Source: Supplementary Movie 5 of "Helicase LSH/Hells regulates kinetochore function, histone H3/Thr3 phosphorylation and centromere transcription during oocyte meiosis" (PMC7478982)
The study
The authors remove LSH from mouse oocytes and examine what it does at centromeres and kinetochores and in meiotic maturation. Here LSH is deleted only in oocytes (conditional knockout, cKO, by Zp3-Cre).

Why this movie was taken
It is the cKO half of a pair; Movie 4 is the wild-type control, labelled with H2B-GFP (green). The two share one caption; the red signal and file order point to the cKO movie. Fully grown germinal-vesicle-stage oocytes were injected with mRNA for histone H2B-RFP, which marks chromatin (red), held in milrinone overnight, then released to mature in vitro. Only the red channel is visible; the cell outline and spindle are not shown. Methods: confocal stacks every 30 min for 16 h, 5 µm steps over 100 µm, analysed as maximum-intensity and 3D reconstructions. No clock or scale bar is visible in the frames supplied. The file has 33 frames, about 20 distinct, so the exact time per frame is unsure.

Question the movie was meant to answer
How do the chromosomes of an oocyte without LSH behave during in vitro maturation, and how far does meiosis proceed?

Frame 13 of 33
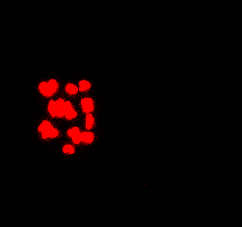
The oocyte has resolved its chromatin into compact chromosomes and is in prometaphase I, after nuclear envelope breakdown. H2B-RFP first filled a broad germinal-vesicle-sized mass, which collapsed to about 60% of its projected area at roughly 2.5 h; the envelope had presumably just broken down. Bodies then spread outward from about 3.5 h, and the scatter has been near its widest since 4.5 h. Now, at about 6 h, some nine bodies stand apart. A mouse oocyte carries 20 bivalents, homologous pairs held by crossovers and cohesin, so the larger lobed masses probably contain several, merged by saturation and projection.

Before release, milrinone blocks PDE3A, keeping cAMP high and CDK1 restrained. Once it is removed, CDK1 activation normally drives envelope breakdown and condensation. Microtubules then gather into a spindle without centrioles, kinetochores attach and correct their attachments, and bivalents align. When the spindle checkpoint is satisfied, APC/C triggers separase, homologues part, and one set leaves in the first polar body.

LSH is a SNF2-family chromatin remodeller, known from other work to support DNA methylation and heterochromatin at repeats [PMC4330352], including those around the sites where kinetochores form. The movie asks whether chromosomes can align and segregate without it.

The scatter is not by itself a defect: in mouse oocytes chromosomes normally move over the surface of the young, round spindle toward its future equator [PMC12457643], and the wild-type control also spreads its chromosomes after a similar collapse. No tight plate, segregated set or polar-body chromatin is visible.

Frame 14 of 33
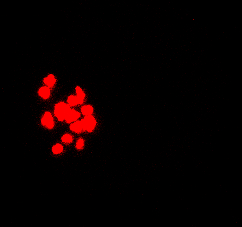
The chromosomes are still being rearranged without congressing, which fits an oocyte still in prometaphase I. H2B-RFP bodies have shifted by roughly their own width. The lobed mass at one edge now appears as two touching bodies, while several on the opposite side sit closer to the central cluster. Three small bodies lie apart at another edge. The group as a whole covers about the same territory, so there is no net gathering into a plate and no set moving away.

Microtubules and motors are probably pushing and pulling the bivalents as kinetochores make and lose attachments, though cell rotation or a changed projection could contribute. The filled centre argues against a simple hollow prometaphase belt seen end-on.

The resolved mass need not mean homologues parting, since overlapping bivalents could simply have separated. Zp3-Cre acts during oocyte growth, after crossovers have formed, so homologues should have entered maturation paired. One interval cannot show that LSH loss is delaying alignment.

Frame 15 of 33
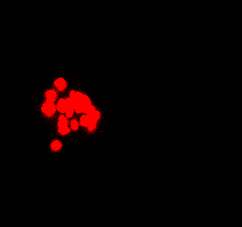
The chromosomes are beginning to cluster, but unevenly, so the oocyte still looks like prometaphase I rather than metaphase. Several H2B-RFP bodies that were separate around the centre and one flank now form a continuous curved mass, and the whole group is slightly shorter along its long axis. Others have not joined: one body lies alone at each end of the group, and a touching pair sits on the flank opposite the mass.

This is the first hint of net gathering. Kinetochore-microtubule attachments and chromokinesin pushing on the arms are probably drawing some bivalents together while others remain unattached or wrongly attached. However, a turn of the spindle could stack chromosomes in projection and look much the same.

The curved mass could be part of a forming plate seen obliquely, but the outliers mean alignment is incomplete at best. No two matching sets have parted, so anaphase I is not evident. Outliers are also normal in prometaphase, so they do not yet point to a defect from LSH loss.

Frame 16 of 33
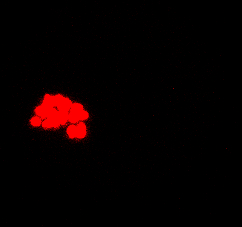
The chromosomes have now drawn together strongly, so congression in this LSH-deleted oocyte is under way, though not visibly complete. Most H2B-RFP bodies have merged into one broad mass with only slits between them, and no body now stands far from the group, as one did at each end before. The group's former long axis has shortened by over a third while its width is little changed, which supports the net gathering suspected in the last note.

More kinetochores have probably gained microtubule attachments that pull bivalents toward the spindle equator. A turn of the spindle could add to the effect by stacking chromosomes in projection.

The mass is still too thick and lobed for a clean edge-on plate: a two-lobed body hangs off one end and a small one touches the other. This fits late prometaphase I or a tilted, imperfect plate. The two-lobed body is too small to be a segregated homologue set, so nothing indicates anaphase. The whole group has also shifted by about one body width, but without the cortex, spindle migration cannot be told from oocyte drift.

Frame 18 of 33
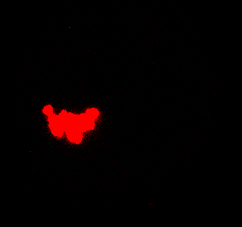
The chromosomes have packed into a single irregular band, so congression has continued, but the LSH-deleted oocyte has not formed a clean metaphase I plate. The slits within the H2B-RFP mass have closed, and the two-lobed body that hung apart is no longer distinct. Gathering was not smooth: midway, the mass opened into lobes and one body stood clear at its edge, before everything became continuous. That fits bivalents still losing and remaking kinetochore attachments as spindle forces draw them inward, although individual bodies cannot be followed at this sampling, and spindle rotation with saturation could hide remaining gaps.

The band is now about 1.6 times longer than it is thick, as a roughly edge-on plate would be. Yet one body projects from each end on the same face, and a large lobe bulges from the other. These are probably bivalents not yet balanced at the equator, or a bowed or tilted plate. No two matching sets have separated, so anaphase I is still not evident.

This is not yet a delay. The band appears at about 8.5 h, some 6 h after the chromatin collapsed; the wild-type control formed its plate about 6.5 h after its own collapse, though a cleaner one, more than twice as long as thick.

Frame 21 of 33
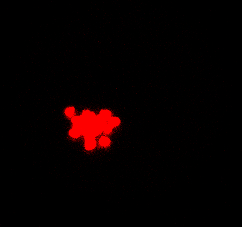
The chromosomes have not held the band: a core stays gathered, but bivalents at its rim have come loose, so this LSH-deleted oocyte still looks like prometaphase I. H2B-RFP bodies first pushed out on one face, then as many as four stood nearly or fully clear of the core. Some have since merged back, leaving one isolated body and another barely touching a corner. The band was therefore transient.

Kinetochores are probably still losing and remaking attachments, with Aurora kinases releasing wrongly tensioned ones, which would keep the spindle checkpoint active. Disturbed pericentromeric chromatin could weaken those attachments, but this movie cannot test that. A plate tilting toward face-on could also broaden the group, though it would not readily explain bodies that detach and rejoin.

The whole group has also moved by nearly two body widths, from spindle movement or oocyte drift. The loose bodies are scattered around the core, not parted into two sets, so anaphase I is still not evident.

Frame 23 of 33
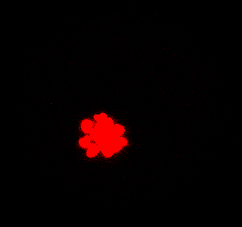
The loose bivalents have been drawn back to the core, so the chromosomes of this LSH-deleted oocyte are again one connected group, but still without a recognisable edge-on plate. The isolated H2B-RFP body and the one barely touching a corner no longer stand apart. The group first closed into a compact mass, then its rim reopened slightly, with lobes around most of the edge and a small gap on one flank. The loosening in the last note was therefore as transient as the band before it.

Spindle forces are probably recapturing stray bivalents without holding them in a stable alignment. However, the nearly round, lobed outline could also be a plate seen face-on, with arms radiating outward, and this projection hides the depth needed to tell. The whole group moved by about one body width, from spindle movement or oocyte drift. No two sets have parted, so homologue segregation is still not evident.

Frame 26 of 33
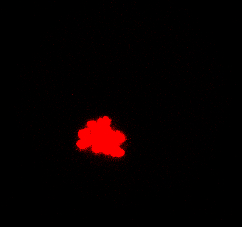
The chromosomes of this LSH-deleted oocyte have stayed together as one mass but are still shifting within it, without settling into a plate or entering anaphase. The gap inside one flank of the H2B-RFP mass closed, and deep clefts cut into two sides before largely filling in. The rim then changed shape again, leaving a roughly triangular group with a lobe projecting from one corner. Unlike in the earlier loosening, no body broke free.

Spindle attachments are probably now holding the bivalents close together while their positions along the spindle remain unbalanced. Loss of the rounder outline weakens the idea of a stable face-on plate, although tilting could also reshape the projection. The clefts did not deepen into two parting sets, so homologues have not visibly segregated. An active spindle checkpoint would explain continued prometaphase I, but H2B-RFP cannot report it, nor show whether LSH loss is responsible.

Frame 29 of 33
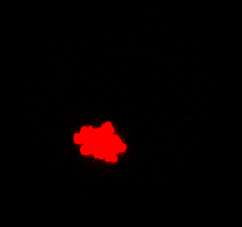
The chromosomes of this LSH-deleted oocyte remain one tight group without progressing to anaphase, and the bivalents at its rim are still moving. The H2B-RFP mass first flattened into a smoother oval with one lobe jutting from an end, then broadened again. A body at one edge became almost separated by a thin slit, then rejoined, ending as a projecting lobe. The mass's overall size hardly changed.

Several other lobes kept roughly the same places around the rim through the later part of the interval, so the group may be rearranging less than before. Spindle microtubules are probably holding most bivalents near one another while a few still shift their attachments. A tilted or face-on plate with radiating arms therefore remains possible, and projection cannot separate it from a disordered prometaphase I cluster.

The body at the edge was far too small to be a homologue set, and no polar-body chromatin appears. Meiosis I has not visibly advanced, but the cause cannot be read from chromatin alone.

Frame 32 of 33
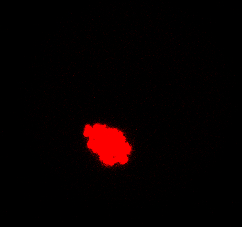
The chromosomes of this LSH-deleted oocyte have redrawn their outline without packing any tighter, and meiosis I still shows no anaphase as the recording nears its end. Most of the lobes around the H2B-RFP mass drew in over successive frames, turning a star-like outline into a thick, smoother oval, while the area it covers stayed the same and its long axis turned by about 20 degrees. One small body still juts from an end behind a notch. This weakens my suggestion that the rim was settling, since its bivalents were still being repositioned or the whole spindle was turning.

Spindle forces are probably holding most bivalents near a common equator. The oval, about 1.5 times longer than thick, could be a tilted plate, but an earlier band came apart again, so this shape need not be stable alignment.

In other work, mouse oocytes part their homologues 7 to 9 hours after envelope breakdown [PMC6168559], and the wild-type control had two sets by about 8.5 hours after its chromatin collapsed. Here about 13 hours have passed since the collapse, roughly 15.5 after release, so one undivided group points to stalled meiosis I, possibly with the checkpoint still active. A division along the viewing axis would be hidden, which keeps that provisional.

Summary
A maturing mouse oocyte condenses its chromosomes, gathers its bivalents on an acentriolar spindle, and normally parts homologues once kinetochore attachments satisfy the checkpoint. This LSH-deleted oocyte completed the gathering only loosely. All 33 frames are distinct, so 30-minute spacing fits the stated 16 h. H2B-RFP chromatin filled a germinal-vesicle-sized mass until frame 5, collapsed by frame 6 (2.5 h), presumably at envelope breakdown, and spread into scattered bodies by frames 10–13 (4.5–6 h), as in prometaphase I. By frame 15 some had clustered, and by frames 16–18 (7.5–8.5 h) they had formed a thick band. The band did not last: bodies pushed out from frame 19, and up to four stood nearly or fully free at frames 20–21 (9.5–10 h). They rejoined by frame 23 (11 h). The mass then changed shape through frames 26–29 (12.5–14 h) and was a thick, smoother oval at frames 32–33 (15.5–16 h). Spindle forces could therefore bring chromosomes together but probably did not hold them in a stable plate. No two sets parted, and no polar-body chromatin appeared.

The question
The movie answers this for one oocyte. Without LSH, chromosomes condensed, scattered and congressed (frames 6–18), lost their band-like arrangement (frames 19–21), and regathered into one undivided mass (frames 22–33). Congression was not clearly late: the band formed 6 h after the chromatin collapse, and the plate in the wild-type control (Movie 4) about 6.5 h after its own. What differed was the outcome. The control held a cleaner plate and had parted its homologues about 8.5 h after collapse (9.5 h in the recording); this oocyte had not done so after 13.5 h. Other work puts anaphase I at 7–9 h after envelope breakdown [PMC6168559]. A stall in meiosis I with unstable alignment is the best reading, and it agrees with the caption, which reports frequent metaphase I arrest in the mutants. A tilted or face-on plate, or a division along the viewing axis, is not excluded. The spindle, cortex, kinetochores and checkpoint are not shown, so the cause is open. One oocyte per genotype, with different labels, gives neither the frequency nor proof that LSH loss is responsible.

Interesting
First, the band formed and then shed bodies before regathering (frames 18–23). Attachments may be made but not stabilised. I am fairly sure of the loosening, less so of its cause. Imaging kinetochores and microtubules live, with cold-stable fibre and MAD2 assays, would test it.

Second, the whole group wandered rather than migrating steadily. It travelled one way until about frame 12, turned, came partly back by about its own width between frames 16 and 22, and then hardly moved until frame 31. Such a U-turn fits oocyte drift or rotation at least as well as directed spindle migration, though a spindle that stops moving would look similar in the later part. Imaging the cortex and actin, with formin-2 inhibition, would separate them.

Third, the bodies that came loose were mostly small, round and single (frames 20–21). They were about the size of the single bodies seen at frames 10–13, so their size gives no sign of half-sized univalents, although saturation blurs the comparison. Ordinary bivalents with unstable attachments are the simpler guess. Univalents remain possible, and in Mlh1-null oocytes they move back and forth along the spindle during a checkpoint-dependent arrest [PMC3898714]. Chromosome spreads stained for centromeres and cohesin, plus faster unsaturated imaging, would distinguish them.

